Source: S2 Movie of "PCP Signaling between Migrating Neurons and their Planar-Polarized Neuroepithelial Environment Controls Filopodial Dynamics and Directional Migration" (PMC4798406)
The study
Facial branchiomotor neurons (FBMNs) are born in rhombomere 4 of the hindbrain and migrate posteriorly to rhombomere 6. The authors disrupt PCP components in the neurons or in the surrounding tissue, and film single neurons at high resolution in living embryos, to test what PCP signalling does in this migration.

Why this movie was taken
It is part of the basic description of how an FBMN's surface behaves, alongside movies of membrane markers. The FBMN expresses LifeAct-GFP, which labels filamentous actin; here it is shown as a single greyscale panel, brighter where there is more signal. Frames are 13 s apart, 40 frames, so about 8.5 min in all. The paper does not state the genotype (no mutation or treatment is mentioned), embryo age, rhombomere or orientation for this movie. No clock, scale bar or labels are printed.

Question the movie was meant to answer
What kinds of protrusion, if any, does an FBMN make, and how is filamentous actin distributed in the cell over time?

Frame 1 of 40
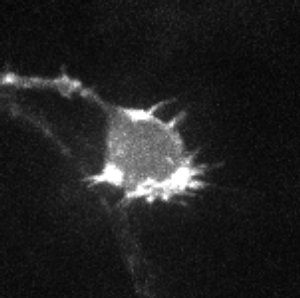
This facial branchiomotor neuron is already polarised, gathering filamentous actin into a few cortical domains and projecting filopodia from them. FBMNs are motor neurons that move their cell bodies from rhombomere 4 to rhombomere 6 through the neuroepithelium while their axons lengthen behind them; membrane imaging shows them moving in an amoeboid manner without a prominent leading process (PMC2857861). In migrating cells generally, actin polymerisation pushes out protrusions, adhesions give them grip, and myosin contraction moves the soma. PCP proteins in the neuron and its surroundings could bias where protrusions form or how long they last; this movie, with no stated perturbation, describes the protrusions themselves.

LifeAct-GFP is densest in a broad band along the soma edge roughly opposite the long process, where many short, spiky filopodia fan out. A separate cluster sits at a neighbouring corner with its own spikes, and a third patch lies near the base of the process, with two slender filopodia close by. The stretches of cortex between are much weaker. The even signal across the soma, including the nucleus, is probably largely probe that is not on filaments, either free or bound to actin monomer, for which LifeAct has high affinity (PMC7717565).

The beaded process, probably the axon, carries actin-rich swellings with tiny spikes. The fainter fibres nearby may belong to other neurons. The filopodia-rich side could be the leading edge, but one frame cannot show direction of travel.

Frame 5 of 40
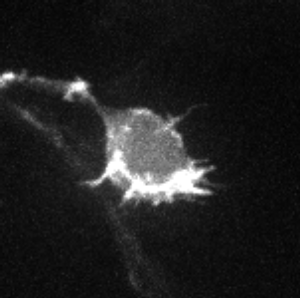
The neuron is rebuilding its cortical actin within a minute, losing one patch while strengthening the domain opposite the process. In these 52 s the patch near the process base shrinks steadily to a thin cortical line, and the filopodium beside it is gone by about halfway. This probably reflects filament disassembly outpacing new polymerisation, though drift out of focus could add to it. Its neighbour instead lengthens into a thin, curved filopodium, whose actin-rich base now seems to continue across the soma, so fates differ even between adjacent filopodia.

The corner cluster gathers its spikes into one longer, tapered protrusion that then bends, while its actin spreads up the adjacent cortex and joins the broad band. Individual spikes along that band change from frame to frame, yet the band persists: the domain outlives its filopodia, probably because nucleators stay active there.

In the process, the nearest swelling compacts, brightens and shifts slightly toward the soma. The soma itself has not clearly advanced.

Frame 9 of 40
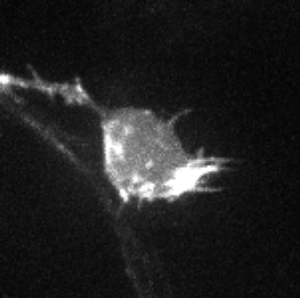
The neuron narrows its main protrusive activity to one corner of the soma, opposite the process, while actin from the neighbouring cluster climbs the flank toward the process. Over 52 s the broad actin band breaks up from its middle: a gap opens within about 26 s, and the remaining pieces shrink to small patches. At the surviving end, the soma tapers outward and its short spikes give way to fewer, longer filopodia, probably bundled filaments growing from a shared actin-rich base. Saturated signal hides whether that corner actually gained filaments. The earlier idea that the whole band outlives its filopodia was too broad: only this end has persisted.

The bent corner protrusion retracts by about 39 s as actin drains from its base. At the same time, actin on the flank between that site and the process rises about fivefold, forming a dense cortical line with patches just inside it. The two changes together suggest a front of assembly or a flow moving along the cortex, although independent loss and gain would look alike. This flank grows almost no filopodia, so dense cortical actin alone does not make protrusions. The lone thin filopodium survives but shortens.

Along the process, the compact swelling spreads out and dims as a slender side filopodium grows nearby, so the process also remodels its actin. The soma changes shape without clear net movement.

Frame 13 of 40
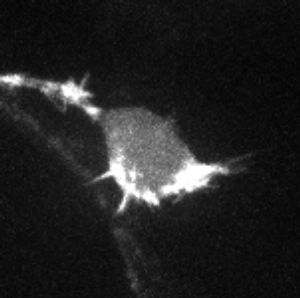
The neuron is rebuilding a second protrusive domain, so the narrowing to one corner reported in the last note was temporary. The actin that had climbed the flank below the process first thickens and extends back down it, and within about 26 s the cell grows two stout filopodia there, close to where the bent protrusion had retracted. Over the next 26 s actin almost vanishes from the end of that flank nearest the process but stays dense at the filopodial bases. The cortical actin has thus shifted toward the process and back again in under two minutes. This could be cortical flow away from the process, or disassembly at one end with polymerisation at the other, as in a travelling actin wave; the signal alone cannot separate them.

At the original corner, filopodia converge on a tapered protrusion bearing longer, very thin extensions, probably as bundles merge or pull together. The lone filopodium shrinks away by about 39 s, leaving the cortex around it smooth and actin-poor.

In the process, a new actin spot forms at its junction with the soma and enlarges, while the nearby swelling brightens and regrows spikes. The soma still shows no clear net advance, so strong protrusion here is not yet translocation.

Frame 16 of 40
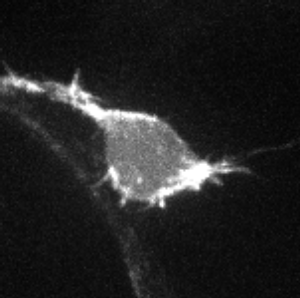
The neuron now assembles actin at the rear-like pole beside the process, while the second protrusive domain declines. Actin first fills the process near its junction with the soma, roughly doubling there within 26 s, as the junction spot lengthens and joins the swelling, which loosens into strands. Then, within the last 13 s, a continuous actin band lines about half a soma width of cortex next to the junction. Its near-simultaneous appearance along this stretch favours local assembly or recruitment over slow spread from the junction, although a focus shift could contribute. The band bears almost no filopodia and the rounded edge beneath it flattens only slightly, so it may be contractile cortex; myosin is not labelled, so this is a guess.

Of the two stout flank filopodia, one kinks and shrinks to a stub, and the other thins as actin at its base declines. At the original corner, filopodia splay apart and one very thin filopodium lengthens to about the edge of the field, roughly a soma diameter from the cell, suggesting long-range probing. The soma still has not clearly advanced.

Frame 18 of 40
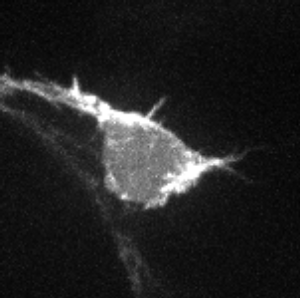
The neuron is turning the new cortical band beside the process into a protrusive site. Over 26 s the band thickens and actin lines more of the cortex toward the opposite corner; its persistence makes a brief focus shift less likely. A straight filopodium emerges near the far end of the thick stretch within 13 s and about doubles in length by the next, probably by polymerisation at its tip. This weakens my earlier guess that the band is purely contractile, though cortex can both contract and seed filopodia.

The second domain keeps dismantling: its stout filopodia are gone, its actin thins, and the flank rounds into a smooth bulge. Beside it, short spikes give way to a ragged, sheet-like fringe outside the dense actin, suggesting a switch toward branched filaments.

The original corner gathers its filopodia into one tapered stalk with two thin branches, while the long filopodium shortens or leaves focus. The soma still shows no clear advance.

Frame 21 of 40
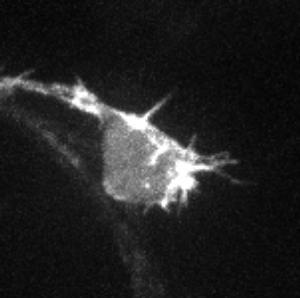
The neuron is condensing its spread-out cortical actin into compact foci, each carrying filopodia. Over 39 s the band beside the process clears from the junction and gathers into a dense wedge at the base of the straight filopodium, which persists and lengthens only slightly. Contractile flow toward the filopodium or disassembly at the far end could each do this; the cleared edge straightens, which fits tension without proving it.

At the original corner, actin draws toward the base of the stalk, and the ragged fringe resolves into separate spikes, so any switch to branched, sheet-like protrusion was brief. One filopodium on the nearby bulge appears and shrinks within about 26 s, while a small new one beside the stalk persists.

Across the soma, a short actin rod appears within 13 s, then extends into a bent bundle reaching the soma edge between the wedge and the corner. It is probably a ridge or filopodium on the upper or lower surface, though an internal bundle is possible. The soma still holds its place.

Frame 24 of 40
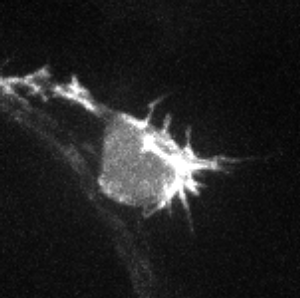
The neuron is consolidating scattered cortical actin into one thick cable that ends in the corner domain, while new filopodia rise beside it. Within 13 s the bent rod is replaced by a dense mass just inside the soma edge. Over the next 26 s this mass extends and narrows into a continuous link to the corner, as actin thins in the neighbouring wedge. The rod's rapid replacement makes a single surface filopodium less likely than a cortical bundle or ridge. Alignment by myosin, crosslinking or new assembly could each build the cable.

Outside it, a dimmer, probably thin fringe persists and sprouts two upright filopodia, so sheet-like and spiky protrusions coexist here. The straight filopodium keeps its shape until the last 13 s, then kinks sharply with its tip nearly in place, perhaps buckling as actin flows rearward or its base shifts.

The corner's spikes separate and one lengthens downward along the flank side. In the process, actin regroups into a new spiky cluster farther from the soma, which has not clearly advanced.

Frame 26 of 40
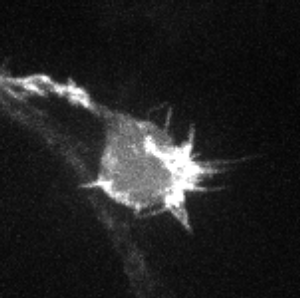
The neuron is redistributing cortical actin, clearing the side next to the process while enlarging the corner domain and restarting a site on the opposite flank. The wedge fades over 26 s, and its filopodium relaxes from a sharp kink to a curve, then becomes a faint, bent thread, so it may be disassembling once its actin-rich base is gone. The neighbouring upright filopodium, however, persists after actin around its base dims, so the two losses are not tightly coupled.

The cable stays linked to the corner, where actin broadens into a thicker mass, by flow along the cortex or local assembly. There the stalk splays into separate thin filopodia, while two downward filopodia become a tapered, web-like protrusion, perhaps with actin-filled membrane between them.

At the flank's far end, a tiny point appears within 13 s and becomes a clear filopodium by the next, as actin strengthens along the adjoining cortex. This fits renewed local nucleation. The process loses some spikes; the soma has not clearly advanced.

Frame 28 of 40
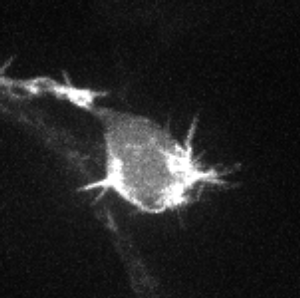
The neuron is building the restarted flank site into a second strong actin domain while the corner's actin mass loosens. Over 26 s, dense actin spreads from the filopodial base up the adjacent cortex toward the process and along the flank, supporting renewed local assembly, though flow could contribute. A second filopodium appears there within 13 s. The first one looks longer mainly because its base moves inward while its tip barely shifts; the tip may be anchored as the cortex beneath contracts, although tip polymerisation could balance rearward flow.

A thin strand spanning the gap between flank and corner gives way in the last 13 s to a smooth, actin-lined rim, perhaps as the soma bulges out to it. The cable's inner end thins and shortens, and the downward web breaks into fine spikes, so that web-like protrusion was brief. The corner's filopodia reconverge on a branched stalk, and one upright filopodium lengthens as its neighbour fades. The process grows new side filopodia. Drawing in one flank reshapes the soma without clear translocation.

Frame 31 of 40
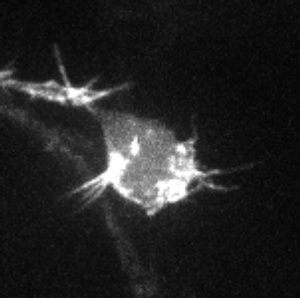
The neuron is strengthening the flank domain as the corner domain breaks into smaller actin structures. Over 39 s, the flank's two filopodia become a fan of at least four, and actin at their shared base thickens inward over the soma. Their tips now advance while the base stays nearly still, so this growth fits polymerisation at the tips; the stationary tip I described last time was only temporary.

At the corner, the actin mass opens into a ring within 13 s, then fragments, probably through local disassembly or outward-moving assembly. Its upright filopodium curls and nearly disappears, leaving two long, thin filopodia prominent. Actin reaches the lower rim and pulls or pushes it into a point, so the smooth rim was transient.

Over the soma, a tiny actin focus forms, brightens and elongates, perhaps a surface protrusion seen nearly end-on. The process also lengthens two filopodia near its junction. Protrusion therefore continues at opposite sides without clear soma translocation.

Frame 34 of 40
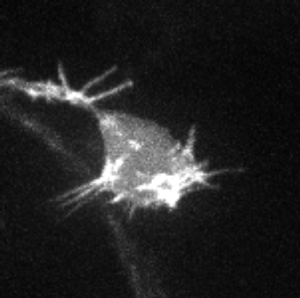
The neuron is reassembling the corner domain while its flank domain sheds actin, so the corner's fragmentation was temporary. Over 39 s, the corner's scattered actin gathers, mostly in the last 13 s, into a dense band near the lower rim, by contraction, flow or new assembly. Its long filopodia shorten, but the upright one, nearly lost before, regrows thicker.

At the flank, base actin first extends inward as a bar, then thins and breaks up, yet the fan's filopodia keep lengthening. Their growth therefore does not track the amount of actin at the base, which fits tip polymerisation fed by soluble monomer. The focus over the soma bends and dims, so it too is short-lived.

Between the domains, the pointed rim broadens into a ragged fringe with small spikes, perhaps branched actin pushing thin membrane outward. In the process, one filopodium shortens as its neighbour lengthens, while a diffuse actin patch appears in the soma beside the junction. The soma still has not clearly translocated.

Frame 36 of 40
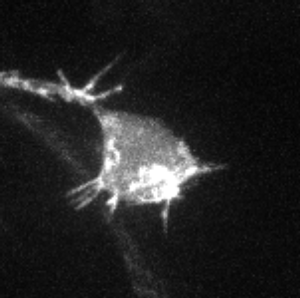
The neuron is concentrating actin at the corner domain while withdrawing the flank's fan of filopodia. Over 26 s, the corner's band thickens into a broad mass, and the ragged fringe beside it becomes a smooth, actin-lined rim enclosing a small meshwork, so the fringe was short-lived. A filopodium appears from the mass within 13 s and roughly doubles in length by the next frame, probably by tip polymerisation. Meanwhile the regrown upright filopodium collapses to a stub and then into the cortex, so protrusion shifts between sites within one domain.

At the flank, actin keeps leaving the filopodial base and forms a loop along the cortex nearer the process, by flow or by disassembly and reassembly. The fan shortens steadily over both intervals, losing about a quarter of its reach. Its growth therefore outlasted the decline of its base only briefly, so the base may still matter with a delay of tens of seconds; rearward flow may now outpace tip assembly. A stout protrusion nearby thickens.

The focus over the soma disappears. On the process, one filopodium lengthens as its neighbour shortens. The soma has not clearly translocated.

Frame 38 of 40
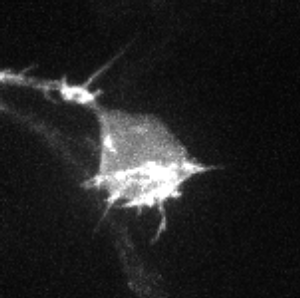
The neuron is joining its corner and flank domains into one actin-rich zone across the soma side facing away from the process. The corner's mass loosens and spreads within 13 s, then by 26 s dense strands reach the flank around a dimmer meshwork. Such rapid bridging favours local assembly along the cortex, perhaps with contractile alignment. Meanwhile, actin clears from the soma edge between the process and corner, and the flank's loop condenses into a small spot, so cortical actin is now more polarised than two frames ago.

Protrusions do not all follow this gain. The flank's fan retracts to a blunt stub even as actin arrives at its base, whereas the neighbouring stout protrusion becomes a longer, thin filopodium. The filopodium below the mass also lengthens, then bends.

In the process, actin compacts into a bright swelling near the junction; two side filopodia shorten while a third lengthens. The soma's edges straighten without clear translocation.

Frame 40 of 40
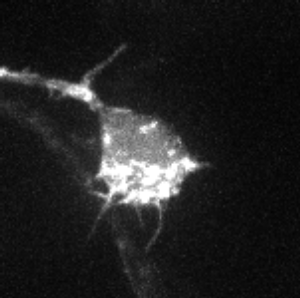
The neuron consolidates actin across the pole facing away from the process, so the bridge between corner and flank becomes one dense, patchy meshwork. The bridge first breaks into clumps, then fills in by 26 s, which fits rapid local assembly, perhaps with contraction gathering filaments. The corner's pointed filopodium draws in by about a tenth of a soma diameter while the actin-poor edge toward the process rounds slightly outward, possibly as pressure pushes on weaker cortex.

Filopodia below this pole lengthen, including a former stub, and a side branch grows at the flank as the old blunt protrusion withdraws. Over the soma, a faint focus brightens into a short rod and a second appears. In the process, the swelling dims and spreads, and its long filopodium shortens.

Over 8.5 min, this neuron makes mainly filopodia, with brief sheet-like fringes. Its actin domains repeatedly dissolve and reform, mostly on the side away from the process. The soma's centre shifts by only about a tenth of its diameter, no more than its shape changes can explain. At published FBMN speeds of 0.11–0.17 µm/min (PMC2857861), a migrating soma would cover only about 1–1.5 µm in this time, so slow migration is not excluded. Whether the actin-rich side leads migration, or PCP biases it, remains untested here.

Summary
This facial branchiomotor neuron keeps one protrusive corner throughout while continually rebuilding actin elsewhere. From the start (0 s), it concentrates filamentous actin and filopodia mainly on the soma side facing away from its process, probably an axon. By about 1 min 45 s the broad band breaks up and one corner dominates protrusion, while actin climbs a flank toward the process; it then shifts back, and by 2 min 35 s this flank grows stout filopodia. From about 3 min 15 s to 3 min 40 s, actin lines the cortex beside the process and seeds a filopodium, so the soma's actin is briefly shared almost evenly between its two sides. As that band fades, a cable reaching the corner assembles just inside the soma edge by 5 min. The corner fragments around 6 min 30 s as the flank grows a fan of filopodia, and reassembles by 7 min 10 s. By 8 min 27 s corner and flank form one dense meshwork. Local polymerisation and disassembly probably drive this turnover, with flow or contraction possibly gathering filaments. The soma changes shape without clearly translocating. Average published FBMN speeds, 0.11–0.17 µm/min (PMC2857861), predict only about 1–1.5 µm in this time, so the movie is too short to say whether this exploration is coupled to migration.

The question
The movie answers this clearly for one neuron over 8.5 min, and only partly for FBMNs in general. The neuron mainly makes filopodia: short spikes in frame 1, one reaching about the edge of the field in frame 16, fans and side filopodia on the process in frame 34. Sheet-like or web-like fringes are brief (frames 18, 24, 26, 34). Actin forms cortical patches, bands and cables that dissolve and reform within tens of seconds, usually on the side away from the process (frames 1, 34, 40), but sometimes beside it (frames 16–24). Saturated signal hides changes within the densest patches, and LifeAct itself can interfere with cofilin binding (PMC7717565), so native turnover may differ. Without a stated orientation, clear migration or a perturbation, the movie cannot show which side leads or what PCP does.

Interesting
First, filopodial growth and basal actin are out of step: the flank's fan lengthens slightly as its base loses about a quarter to a third of its bright actin (frames 31–34), shortens while the base is still weakening (frames 34–36), then retracts further as actin returns (frames 36–38). Tip assembly and basal cortex may be controlled separately, or the tips may follow the base with a delay of tens of seconds. I am moderately sure of the order, given focus limits; volumetric imaging with a tip marker such as VASP or formin could test it.

Second, actin domains break down and return at similar sites (corner, frames 31–34; flank, frames 1, 9–13 and 26–28). A membrane or adhesion cue may persist where actin does not. The flank site also lies close to a faint neighbouring fibre in projection, so outside contact is another candidate. The recurrence is visible but the cue is a guess; one could compare recurrence with randomised positions, label the fibre, image Rac or Cdc42 sensors, and perturb PCP components.

Third, the process shaft near the soma makes its own actin swellings and long filopodia (frames 16, 34, 40), and fills with actin before the neighbouring soma cortex does (frames 13–16). It may probe tissue or anchor the cell. The activity is clear, its role uncertain; local laser ablation or focal actin inhibition there, followed by soma tracking over an hour or more, would test it.

